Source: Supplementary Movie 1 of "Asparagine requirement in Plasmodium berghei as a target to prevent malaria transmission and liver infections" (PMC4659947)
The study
The authors delete the parasite's asparagine synthetase gene, lower blood asparagine in mice with the enzyme asparaginase, and compare knockout and wild-type parasites in blood, mosquito and liver stages.

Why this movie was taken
It is the untreated wild-type (PbWT) reference for the exflagellation assay; exflagellation is the formation of male gametes by male gametocytes. Blood from mice infected with PbWT (ANKA strain) was diluted in exflagellation medium (about 5–10 µl tail-vein blood in 1 ml) and used immediately. It was filmed live in bright field with a 60× objective on a Leica differential interference contrast microscope, with 2 × 2 binning. There is one greyscale panel and no stain or fluorescent marker. The Methods give 300 time points, one every 20 ms, so about 6 s in all. There is no printed clock or scale bar.

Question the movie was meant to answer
What do wild-type male gametocytes look like and do in exflagellation medium, and how do they move, if at all, compared with the surrounding cells?

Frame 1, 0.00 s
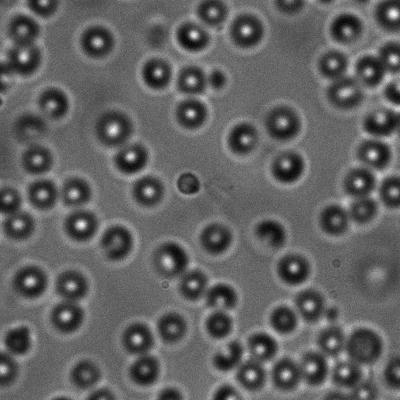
Diluted mouse blood holds mostly red cells here, with a probable *P. berghei* male gametocyte among them. Gametocytes circulate arrested inside red cells until a mosquito's blood meal brings cooling, higher pH and xanthurenic acid, conditions that exflagellation medium imitates. In earlier work, these cues raise cGMP and then calcium, and CDPK4 starts three rapid rounds of genome replication. Meanwhile axonemes assemble in the cytoplasm, the cell escapes its host red cell, and within roughly 10–15 minutes up to eight flagellated gametes beat their way out. This wild-type recording sets the motility baseline for parasites lacking asparagine synthetase; its 20 ms sampling can follow flagellar beating but not the preceding development.

The red cells are passive refractile bodies, dark-rimmed with bright centres. The best candidate parasite is the smaller, rounded cell near the middle of the field, whose low refractility and grainy interior suggest it has shed its haemoglobin-filled host; its dark granules are probably haemozoin. Very faint, thin texture in the medium beside it, away from the nearest red cell, could be emerging gametes, which would place it late in activation. One still image cannot show beating, so a female gamete or another small blood cell remains possible.

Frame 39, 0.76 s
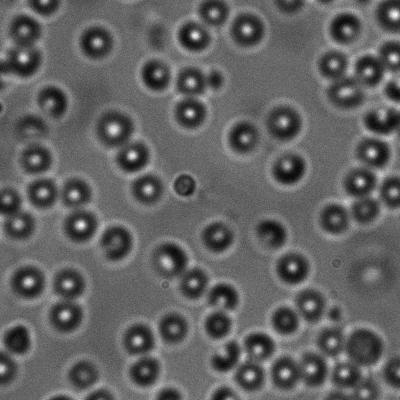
The parasite is exflagellating: thin filaments on one side of it change shape and direction within tenths of a second, sometimes spreading apart, sometimes trailing close together, while the nearby red cells show only slight jitter. This is active bending, most likely by male gametes whose axonemal dyneins slide microtubules against one another using ATP, and it makes the earlier female-gamete alternative unlikely.

The rounded cell body is tugged back and forth by up to a third of its width within 0.2 s, many times more than distant red cells shake, yet it nets a shift of under a fifth of its width. At this scale viscosity stops the cell from coasting, so each jerk should reflect force applied at that moment, and successive forces largely cancel. The filaments stay next to the same side of the body, and no gamete visibly swims free, so they are probably still attached to it. In *P. berghei* the basal-body end emerges first (PMC10719364), but these frames cannot show which end is held. At least two filaments seem present, but they are faint and slip out of focus, so neither their number nor their beat frequency can be read directly.

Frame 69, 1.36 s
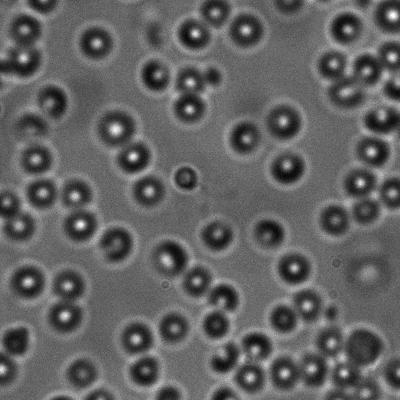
The exflagellating parasite has now been displaced by about a third of its width. Its net gain comes early and again in the last tenth of a second, but the body does not rest in between: it keeps swinging to and fro, with almost no net progress. The gametes are therefore probably exerting force throughout, and the cell advances only when successive pushes fail to cancel. The thin filaments keep reaching from the same side, sometimes stretched nearly straight and sometimes hard to trace, and the body moves obliquely away from them. One nearby red cell drifts a little over half as far in the same general direction while most others barely move, so local flow may contribute.

A dark spot sits repeatedly at the body's edge facing the filaments, perhaps haemozoin swept there by the tugging or the attachment site itself. No gamete visibly swims free.

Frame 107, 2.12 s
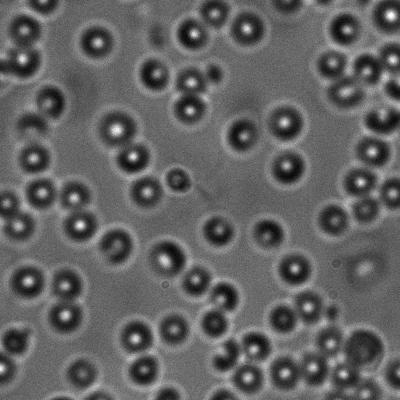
The parasite keeps exflagellating and travels a little over a third of its width, again broadly away from its filaments and now toward a neighbouring red cell. Beneath repeated jerks of up to a quarter of its width, the sideways drift toward that cell is nearly steady until about 2.0 s and then stops; the largest single excursion, near 1.5 s, is partly undone within about a tenth of a second. The thrust from the gametes therefore probably leaves a small average push while most of each jerk cancels. Nearby red cells shift by about half that distance or less, and not all in the same direction, which weakens uniform drift as the explanation; part of their movement may be fluid stirred by the beating.

By 2.12 s one thin process, perhaps a single gamete or several lying together, extends nearly straight for about a body width on the side opposite the motion. The dark granules inside the body change arrangement between moments, so the body may be rocking or its haemozoin shifting. No gamete visibly detaches.

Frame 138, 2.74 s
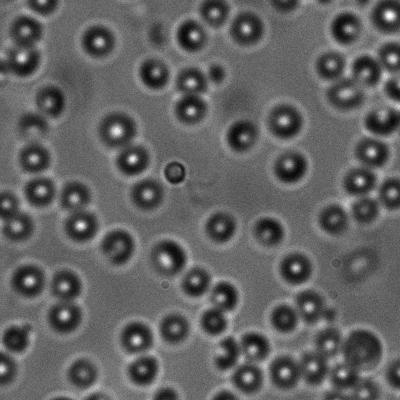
The gametes still beat against their attachment to the parasite, alternately gathering and separating. From one nearly straight, thickened strand at 2.22 s they spread and fade by 2.32 s, gather again by about 2.48 s, sweep through a pronounced curve at 2.64 s, and are spread and faint by 2.74 s. This supports the earlier suspicion that the single process is several gametes lying together, perhaps briefly aligned by hydrodynamic coupling or by sticking.

The body nets about a third of its width, but not along a straight path: a quick first step, slower movement, then a push toward two adjacent red cells by 2.64 s and a partial recoil by 2.74 s. Since coasting is negligible, the recoil means the net force reversed, through either changed beating or resistance from the red cells. A red cell beyond the filament tips jerks by about a fifth of the parasite's width as the first step begins and then drifts partly back. The gathered strand reaches close to that cell's edge around 2.22 s and again at 2.44–2.48 s, so stirred fluid and brief contact are both possible. The body's smaller, sharper outline at 2.74 s is probably tilt or focus, not shrinkage. No gamete visibly detaches.

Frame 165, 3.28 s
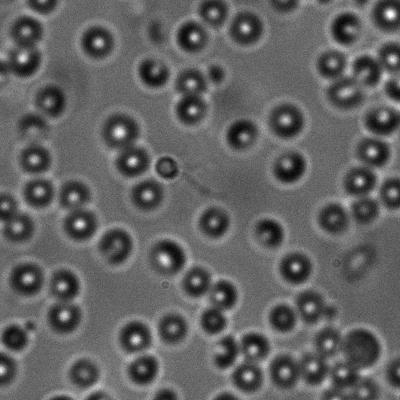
The parasite is still exflagellating, and its gametes again pass from spread to gathered. They are faint and splayed at first, with two diverging widely at 2.80 s, lie together in a shared curve at 3.00 s, and from 3.10 s form one thickened, nearly straight strand that swings sideways by 3.28 s. The repeated bundling and parting suggests transient alignment rather than permanent fusion.

The body gains a little under half its width, still broadly away from the gametes. Its advance toward the two adjacent red cells is broken by a short recoil around 3.10 s, then a zigzag, as expected if the net force changes direction with each change in beating.

The red cell beyond the gamete tips follows by about a third of the parasite's width, while most others stay nearly still. During the recoil, at about 3.08 s, it and the parasite are drawn toward each other, and by 3.16 s they have moved apart again, so the beating probably drives both cells together. The strand reaches close to this red cell's edge at 3.00–3.04 s, but whether it touches is not resolved. Stirred fluid could couple the cells, and so could adhesion, since exflagellating males of *P. falciparum* are known to attach to red cells (PMC6175877). No gamete visibly breaks free.

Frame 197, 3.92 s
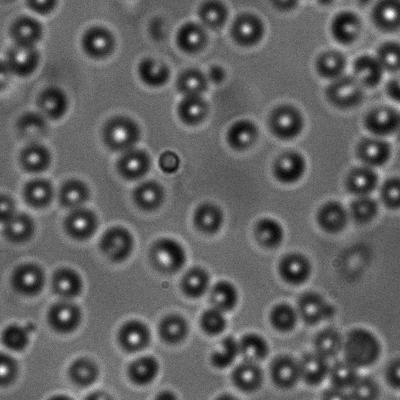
The parasite keeps exflagellating, but its advance has largely stalled beside the two adjacent red cells. It recoils toward its gametes by about a quarter of its width by 3.40 s, then jostles back, mostly sideways past the nearest red cell, for a net shift of only about a quarter of its width. Resistance from those neighbours may contribute, but so may changing thrust.

The gametes shorten into a thick strand at 3.38 s, swing steeply at 3.50 s, splay by 3.60–3.70 s, gather into a curve at 3.82 s and almost vanish by 3.92 s. The body looks narrower at 3.50 and 3.92 s, when the gametes also look short or faint, so the whole assembly is probably rocking, carrying them out of focus. No gamete is seen swimming free.

The red cell beyond the gamete tips approaches as the parasite recoils: their centres close by more than a third of a parasite width by 3.40 s, then separate again by 3.52 s. The red cell then moves toward the parasite until about 3.8 s, while most others barely shift. Because the body is hardly advancing, simple trailing explains this poorly. Beating gametes drawing the two cells together fits better, either through a physical link or through the inward flow they generate, which these frames cannot tell apart.

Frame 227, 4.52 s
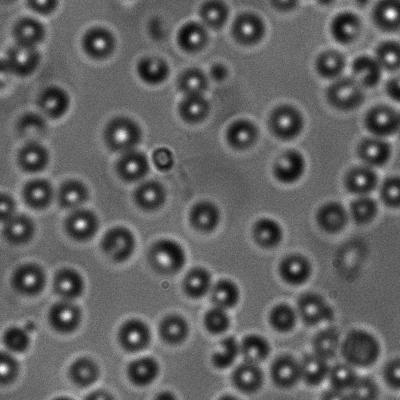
The parasite keeps exflagellating and slips past the nearest red cell again, so the stall was not permanent. It nets about a third of its width, still away from its gametes, but in a back-and-forth pattern: a small recoil by 4.02 s, an advance until 4.22 s, another recoil by 4.32 s, then a quick step by about 4.42 s. The adjacent red cell shifts by only about a tenth of the parasite's width, so it probably deflects the parasite rather than holding it.

The gametes reappear as a thin straight strand at 4.02 s, thicken and curve at 4.12 s, open apart briefly around 4.18 s, gather again by about 4.26 s and bend once more by 4.52 s. Meanwhile the body changes from round to slightly elongated with its granules rearranged, consistent with rocking. No gamete visibly detaches.

The red cell beyond the gamete tips follows unevenly by a little under a fifth of the parasite's width. It approaches during the first recoil but not clearly during the second, and the gap does not close overall. That weakens the case for steady pulling; intermittent contact or stirred fluid remains possible.

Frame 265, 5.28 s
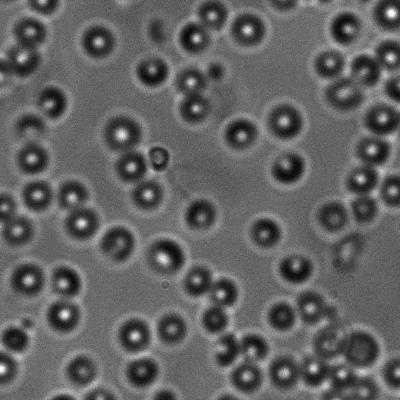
The parasite is still exflagellating, but it has nearly stalled again beside the adjacent red cells, netting only about a fifth of its width, still roughly away from its gametes. The stall is not a loss of beating: the body still jerks by a quarter of its width within 0.2 s, with a sharp dip toward the red cells' side near 4.70 s and a recoil at about 5.06–5.12 s that is reversed by 5.18 s. Other red cells share a common drift of only a few hundredths of that width. The gametes' forces are therefore probably cancelling or working against the neighbouring cells.

The gametes remain faint, traceable only as thin curved strands at moments such as 4.78–4.90 s; by 5.28 s a thin strand extends nearly straight toward the red cell beyond their tips. That cell's approach comes mainly after 5.02 s and exceeds the common drift, while the parasite hardly advances. Intermittent contact or pulling is therefore again plausible, though attachment is unresolved and stirred fluid could do the same. No gamete visibly detaches.

Farther away, a few red cells change appearance without travelling far, probably passive tilting.

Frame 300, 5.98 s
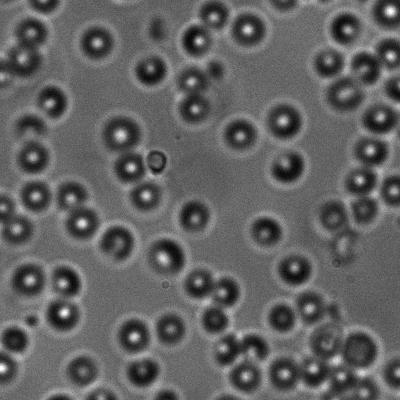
The parasite is still exflagellating at the end of the recording, but the beating moves it little: it nets under a fifth of its width beside the adjacent red cells, mostly sideways along the nearest one. A push that presses it against that cell by about 5.9 s is largely reversed within the next tenth of a second while the cell itself hardly moves, consistent with changing thrust against an obstacle.

The gametes lie as a thin, straight strand around 5.52 s, look short and splayed by 5.74 s, gather again by 5.86 s and are barely traceable at the end. The red cell beyond their tips drifts farther than the parasite, mainly after 5.40 s, but only partly toward it. Pulling therefore remains unproven, and stirred fluid could contribute.

Over 6 s, this wild-type male gametocyte is shaken throughout, at six to ten times the amplitude of distant red cells, and ends about 1.7 body widths from where it began. No gamete is seen to detach, so the movie shows axonemal motility but not gamete release or fertilization.

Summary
Male gametocytes of *P. berghei* circulate arrested in red cells. In earlier work, mosquito-like cues trigger three genome replications and axoneme assembly, then release of up to eight flagellated gametes (PMC5457135). This movie starts after those steps. One rounded, granular parasite, apparently free of its host cell, bears faint filaments at 0.00 s that are clearly beating by 0.76 s, most likely male gametes driven by axonemal dynein.

The gametes alternately bundle and splay, as at 2.22–2.32 s and 2.80–3.28 s, while the body jerks without pause, recoils and rocks. Most of its net travel falls between 1.36 and 3.28 s, broadly away from the gametes. It then stalls beside neighbouring red cells, slips past around 4.4 s, and makes little progress to 5.98 s, although the jerking never weakens. The net shift is about 1.7 body widths. Halting progress fits changing thrust with negligible coasting, but flow may add to it. No gamete visibly detaches.

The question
The movie answers this partly. One wild-type male gametocyte appears as a small, rounded, weakly refractile cell with dark granules and at least two filaments on one side. The filaments are clearest at 3.28 s and in the 2.22–2.64 s sequence. They bend within tenths of a second, and the body swings by a quarter to a third of its width within 0.2 s in every part of the movie, six to ten times the shaking of distant red cells, which net only about a fifth of a parasite width in 6 s. The shaking is spread over roughly 3–8 cycles per second without one clear rhythm. That range includes the fast beat of about 5 per second reported for free male gametes (PMC4150949), as expected if several gametes pull out of step. Active beating is therefore clear. How much of the net travel is self-propelled is not, because flow was not measured. Gamete number, the beat frequency of any one gamete, detachment and fertilization are unresolved, and one cell cannot define the wild-type range.

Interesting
Gametes bundle and part repeatedly. This could be hydrodynamic synchrony or transient adhesion that alters thrust. I am fairly sure of the alternation, not its cause. Faster, multi-plane imaging with labelled axonemes, at varied medium viscosity, would test it.

The red cell beyond the gamete tips travels about 1.3 parasite widths in roughly the parasite's direction, while other nearby red cells move far less. It also shakes three to four times more than distant red cells, and in opposition to the parasite: when the body recoils toward its gametes this cell tends to approach, and when the body advances it tends to retreat, as at 3.28–3.52 s. No other red cell I compared shows this. The beating therefore probably moves this cell, either through gamete adhesion, known for *P. falciparum* males (PMC6175877), or through flow drawn in between the two cells. I am confident of the coupling, not its cause. Labelled gamete membranes, tracer beads and optical-trap pulling would distinguish these.

A distant, defocused pale cell drifts in a similar direction by about 1.9 parasite widths, fairly steadily, and changes outline as if tumbling. Flow above settled red cells may therefore have carried the parasite too. This is moderately likely; beads at several depths and dynein-inhibited controls would measure it.

